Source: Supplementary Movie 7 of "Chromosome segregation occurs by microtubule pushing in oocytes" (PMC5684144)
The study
The authors use live imaging, electron tomography, laser ablation and genetic perturbations in fertilized C. elegans oocytes to ask how chromosomes are moved apart in female meiosis, where spindles form without centrosomes.

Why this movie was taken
It is part of the tests of CLS-2 (the worm CLASP), a microtubule-associated protein with microtubule polymerase activity. Three dissected, fertilized oocytes in meiosis I are stacked: control (top), cls-2 RNAi (middle), and cls-2 RNAi in an oocyte expressing CLS-2 3A::GFP (bottom), an RNAi-resistant mutant with impaired polymerase activity. Green is GFP::alpha-tubulin (microtubules); in the bottom panel CLS-2 3A::GFP is also green, so the two cannot be told apart by colour. Magenta is mCherry::H2B (chromosomes). Each frame is a maximum projection of 4 z-sections, every 15 s; the printed clock runs from -60 to 405 s. Time 0 is not defined for this movie; in the paper's similar movies it is anaphase onset. Scale bar 5 µm.

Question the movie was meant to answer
How do the spindle and chromosomes behave during meiosis I without CLS-2, or with only the 3A mutant form, compared with control?

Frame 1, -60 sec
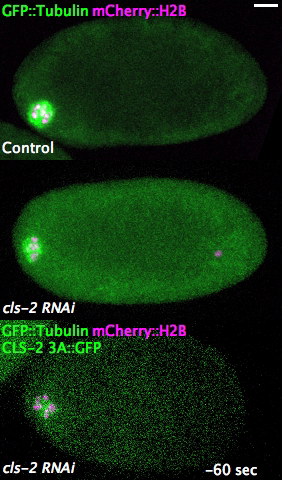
Each fertilized oocyte is carrying out meiosis I with a spindle built without centrosomes, around six bivalents (paired homologous chromosomes), beside the cortex at the future anterior end. In normal worm oocytes, the spindle shortens and rotates until one pole faces the cortex. Homologs then separate as microtubules fill the space between them, and one set is expelled in the first polar body. CLS-2 is known to sit on kinetochores, ring domains and spindle microtubules. Purified CLS-2 suppresses microtubule collapse and promotes rescue, but does not speed growth (PMC10005782). The experiment asks whether segregation needs CLS-2, and specifically the activity the 3A mutations impair, which the authors describe as polymerase activity.

At -60 s no oocyte shows separated chromosome sets, so all appear to be before anaphase. The control has packed tubulin into a dense, rounded spindle with bivalents spread within it, perhaps seen partly end-on. Without CLS-2, the tubulin array covers only about 60% of the control's area, around clustered chromosomes near the cortex. More tubulin signal lies in the cytoplasm, suggesting poorer assembly unless display scaling differs. The lone H2B spot at the opposite end is probably the sperm chromatin. In the 3A oocyte the bivalents form a loose rosette inside a diffuse GFP cloud about three times brighter than the cytoplasm, so microtubules, CLS-2 3A or both have gathered at the chromosomes, although no spindle shape is resolved.

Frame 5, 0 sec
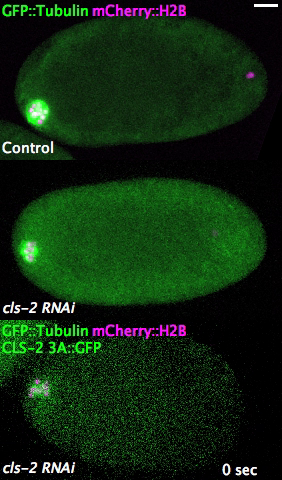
Through this minute the oocytes begin to draw their meiotic spindles in before homologs visibly separate, as expected from the shortening that accompanies anaphase onset in worm oocytes. The control spindle shrinks only slightly, from about 5.9 to 5.6 µm in its longer dimension, while staying densely packed with tubulin and moving about 0.7 µm toward the cortex; motors and APC activation probably drive this, though a change in viewing angle could contribute. Without CLS-2, the microtubule array shrinks by about a tenth in area and its chromosomes draw together, so this early compaction does not seem to need CLS-2.

In the 3A oocyte, the whole chromosome group travels almost 4 µm along the anterior cortex while the cell outline stays still. The GFP cloud travels with it and remains about three times brighter than the cytoplasm, so something still links the bivalents, probably a small microtubule array.

No oocyte shows two chromosome sets with a gap between them. The authors' movie list defines zero as anaphase onset, so onset here must mean a step that precedes resolvable separation. The control's H2B spot at the opposite end, probably sperm chromatin, has come into the imaged planes.

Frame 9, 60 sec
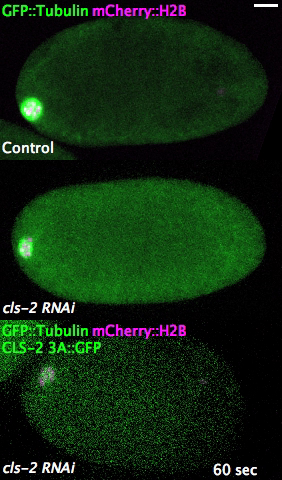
The control oocyte pulls its spindle up against the cortex, where a polar body could later be expelled. The tubulin mass moves about 1.4 µm outward and loses about half a micrometre of its longer dimension, probably through dynein-driven shortening and rotation. Its bivalents crowd together within dense tubulin; a very faint gap across the mass could be early separation, but overlap in the projection leaves this unproven.

Without CLS-2, the spindle also compacts, losing about a quarter of its area, and moves closer to the cortex. Its chromosomes stay in one mass embedded in the middle of the array, with tubulin on both the cortical and the interior side, so compaction and the approach to the cortex continue without visible segregation.

In the 3A oocyte, the chromosomes travel another 3 µm or so and gather from a loose rosette into a tighter cluster. Their GFP cloud goes with them and weakens only slightly, so microtubules near the chromosomes could supply the inward force, although the shared label cannot show this.

The control's sperm chromatin drifts about 7 µm inward before fading from the imaged planes, probably carried by cytoplasmic streaming, so its earlier appearance may also reflect real movement.

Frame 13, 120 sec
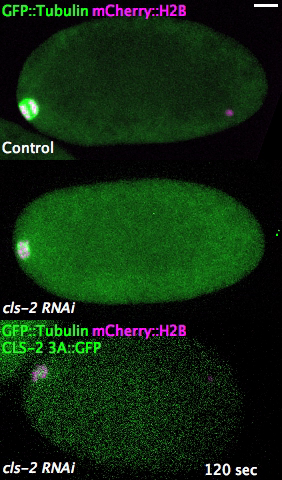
The control oocyte is now clearly separating its homologs. Its bivalents resolve into two parallel chromosome sets between 75 and 90 s, and by 120 s these lie roughly 2 µm apart. One set is against the cortex, positioned for possible polar body expulsion. Dense tubulin fills the space between the sets, consistent with growth and sliding of central-spindle microtubules pushing them apart, although tubulin intensity alone cannot show force.

Without CLS-2, the chromosomes come to lie about 0.5 µm closer to the cortex as the tubulin around them thins, most of all on the cortical side. They stay in one mass with at most a hint of two rows about 1 µm apart, and no tubulin-filled gap forms, probably because the oocyte cannot stabilize microtubules between homologs.

The 3A oocyte also keeps one irregular, arc-shaped cluster, which moves about 1.4 µm nearer the cortex. GFP on it falls slowly but is still about twice the cytoplasmic level. The mutant protein has therefore not restored visible segregation so far, which fits a need for the microtubule-stabilizing activity the mutations impair, though the shared label cannot show how its microtubules are arranged.

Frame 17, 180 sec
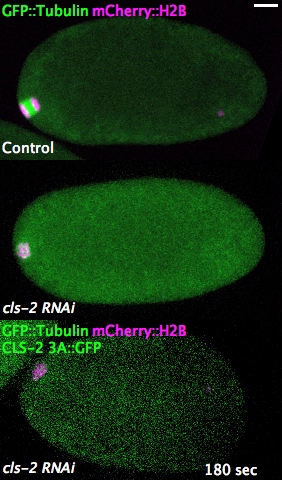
The control oocyte continues anaphase by clearing microtubules from the pole side of its chromosomes while keeping those between them. The tubulin that capped the outer faces of both sets at 120 s is almost gone, leaving a dense central-spindle block with a chromosome plate at each end. The sets move from about 2 to 2.6 µm apart with little change in overall spindle length, so the chromosomes now occupy the former pole regions. Without visible polar microtubules to pull on, pushing from the central spindle becomes more plausible, though weak polar fibres could escape detection.

Without CLS-2, the chromosomes stay in one cortical clump. Around 150–165 s the clump looks faintly double, with two rows about 1 µm apart, perhaps homologs that have let go of each other but are not pushed apart. Its tubulin keeps fading and forms no central block, so this now looks like failed separation rather than a short delay.

In the 3A oocyte, the arc closes into a compact, undivided cluster, and its overlapping GFP fades from about 2 to 1.4 times the cytoplasmic level, probably as microtubules, CLS-2 3A or both leave the chromosomes; the noisy shared label cannot distinguish these.

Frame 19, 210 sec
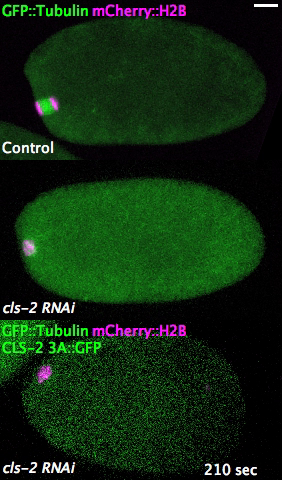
The control oocyte continues to drive its homologs apart while the cortex begins to change shape, probably through the actomyosin contraction known to accompany polar body formation. The sets move from about 2.6 to 3.3 µm apart with tubulin still concentrated between them and none resolvable on their outer faces, which fits continued central-spindle elongation. This tubulin becomes dimmer and more fibrous, perhaps because the microtubule bundles are spreading or losing polymer as they lengthen. Mostly in the last 15 s, the anterior cortex flattens and draws in, and the spindle moves about 3.5 µm inward with its outer set still at the cell edge, so cortical attachment holds.

Without CLS-2, the anterior surface also flattens and the chromosomes shift about 1 µm inward, while the hint of two rows disappears into a single mass. Cortical remodelling therefore seems to proceed despite failed segregation, arguing against a general arrest.

The 3A chromosome cluster also shifts roughly 1 µm inward without dividing, and still shows no distinct central spindle.

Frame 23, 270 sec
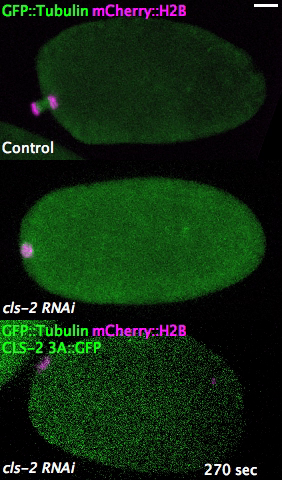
The control oocyte is now expelling one homolog set into what will probably become the first polar body. The cortex retreats about 2 µm by 240 s, and because the outer set follows it inward by only about 0.6 µm, that set comes to lie beyond the main cell outline. It then moves about 1.5 µm outward by 270 s, leaving the inner set just inside the cell edge. The sets separate from about 3.3 to 4 µm while central-spindle tubulin dims, most abruptly between 225 and 240 s, and narrows from roughly 3 to 2 µm across. A contractile ring probably squeezes the microtubule bundles as some depolymerize, though neither ring nor abscission is visible.

Without CLS-2, the undivided chromosomes round up and move closer to the withdrawing anterior surface, but stay inside. Their tubulin has fallen to only about 1.3 times the cytoplasmic level.

The 3A cluster moves about 2 µm outward to the oocyte's edge, becoming elongated and dimmer, partly perhaps through leaving focus, and its GFP no longer stands out from the cytoplasm. Cortical activity may therefore be carrying it toward expulsion whole, but the noisy cell boundary leaves this unproven.

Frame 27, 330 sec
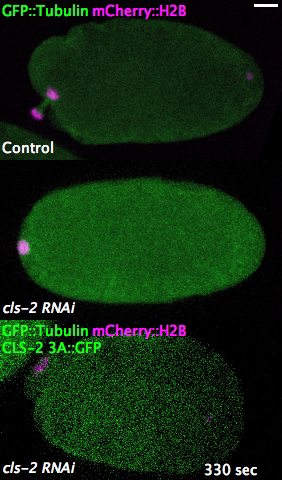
The control oocyte continues to separate its homologs as the polar body connection thins to a stalk. The sets move from about 3.9 to 5.2 µm apart, mostly after 285 s. Microtubules remain in the narrow bridge, so sliding may still push, although the cell body may also be pulling on it. The neighbouring anterior cortex bulges outward while the bridge pivots by roughly 30°, which suggests that cortical contractility and cytoplasmic flow shift the inner set. The bridge is still intact, so abscission is not yet visible.

Without CLS-2, the oocyte carries its undivided chromosomes about 1 µm outward, and the mass now sits flush with the surface or slightly beyond it, perhaps starting expulsion whole.

In the 3A oocyte, an indentation develops and leaves a shallow anterior lobe beside the still-single cluster. Failed segregation therefore does not prevent cortical deformation. The lobe could be an attempt to extrude all the chromosomes, but neither a ring nor closure is resolved.

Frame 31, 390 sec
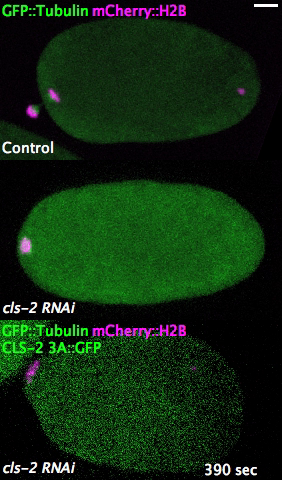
The control oocyte is finishing first polar body formation: its central spindle thins out and the anterior cortex relaxes. The bridge is still visible at 345 s and is lost at 360–375 s, when both chromosome sets are also dim and probably partly outside the imaged planes. By 390 s the sets brighten again and only a faint thread links them, with tubulin remaining mainly as two patches, one on the facing side of each set, probably after most midzone microtubules were severed or depolymerized. The expelled set is compact and clearly outside, while the retained set sits about 2 µm beneath a smooth surface, available for meiosis II. The sets separate only slightly more, from about 5.3 to 5.8 µm, so segregation is nearly complete. The faint thread means abscission cannot be confirmed.

Without CLS-2, the single chromosome mass slips about 0.5 µm back inside, so the possible whole expulsion suggested at 330 s has not happened.

In the 3A oocyte, the lobe smooths away by 375 s without pinching off. Its undivided chromosomes slide about 2.3 µm along the anterior surface and end up flattened against it; whether they are partly outside is unclear. In other work, many oocytes lacking CLS-2 formed furrows beside the spindle that then retracted (PMC7571700), so this lobe may be such a failed attempt.

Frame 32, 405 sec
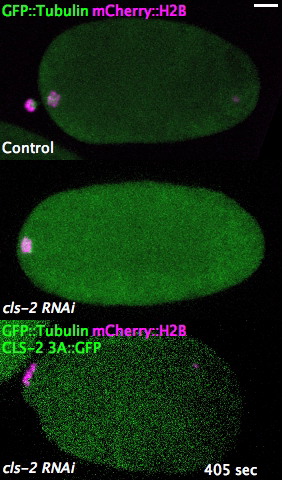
The control oocyte's retained homologs turn as a group, probably because the dismantled central spindle no longer holds them square to the expelled set. In 15 s their narrow, edge-on plate becomes a broader, dimmer rosette with tubulin overlying its centre, as expected if the plate tilts toward face-on. The distance between the sets falls from about 5.8 to 5.1 µm, which probably reflects this tilt and the polar body's shift rather than reversed segregation. A tubulin link is no longer clear, but membrane abscission still cannot be judged.

Without CLS-2, the chromosomes remain one mass just inside the surface. The 3A chromosomes also stay undivided, moving about 1 µm further along the surface as a shallow shoulder and notch reappear beside them, so the cortex there is still active.

By the end, only the control has segregated homologs. This supports a requirement for CLS-2 and suggests that the 3A mutant cannot replace it. The mutant's defect need not be in polymerization itself, because purified CLS-2 suppresses microtubule collapse and promotes rescue without speeding growth (PMC10005782).

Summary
Worm oocytes build a meiosis I spindle without centrosomes, anchor it at the anterior cortex, separate homologs and expel one set. From -60 to 60 s, the control oocyte modestly compacted its tubulin-dense spindle and drew it against the cortex. By 75–90 s it had two chromosome sets. By 180 s it had cleared detectable tubulin from their outer faces but kept a dense block between them, so pushing from the central spindle probably drives separation. The sets moved from about 2 µm apart at 120 s to 5.8 µm at 390 s. Meanwhile the cortex deformed from about 210 s, the outer set lay beyond the cell outline by 240 s, and the microtubule bridge thinned until only a faint thread remained at 390 s.

Without CLS-2, a smaller array formed and compacted, then lost tubulin around its chromosomes. These looked faintly double around 150–165 s, about 1 µm apart, but merged again and ended as one mass just inside the surface. The 3A oocyte began with GFP about three times the cytoplasmic level around its bivalents. It gathered them into one cluster by 180 s and lost this GFP by about 225–270 s; the chromosomes ended flattened along the cortex.

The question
The movie answers this partly. Without CLS-2, chromosomes gathered at the cortex but never separated by more than about 1 µm, and no tubulin-rich central spindle appeared. With 3A, they also stayed together. The control had two sets with tubulin between them at 120–210 s, and one was outside by 240 s, while both depleted oocytes kept one mass. The need for CLS-2 is therefore clear in these examples. The 3A result supports a need for the activity those mutations impair, but not proof that this is polymerization: there is one oocyte per condition and no wild-type CLS-2 rescue. The shared GFP shows that tubulin, 3A or both reached the chromosomes, but not which. Later work with purified CLS-2 found suppression of microtubule collapse and more rescue and pausing, with no faster growth; mutating three residues in one microtubule-binding domain, a comparable lesion, also blocked segregation (PMC10005782). The movie also cannot separate a late central-spindle role from the consequences of poor earlier spindle assembly.

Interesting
First, the cortex deformed although segregation failed: the depleted surface flattened by 210 s, and the 3A oocyte formed a lobe near 330 s that did not pinch off. Loss of a central spindle alone may not explain this. In other work, klp-18-depleted oocytes that failed to segregate often still extruded polar bodies, whereas cls-2 mutants had defective contractile rings and usually failed; CLS-2 was proposed to influence cortical stiffness (PMC7571700). I am fairly sure of the deformation, but not of its cause here. Imaging myosin in 3A oocytes would show whether the mutant also loses this cortical role.

Second, the 3A bivalents moved about 6–7 µm along the cortex as a group before 60 s, while the cell outline stayed still. Weak spindle anchoring could let streaming carry them, but oocyte-to-oocyte variation is equally possible. Tracking many oocytes alongside yolk granules, with streaming blocked, would distinguish these.

Third, after the control's bridge faded, tubulin remained on the facing side of each set at 390 s and overlay the retained set at 405 s. It could help seed the meiosis II spindle or be dying remnants; I am unsure. Photoconverting midzone tubulin and following it into meiosis II would show its fate.

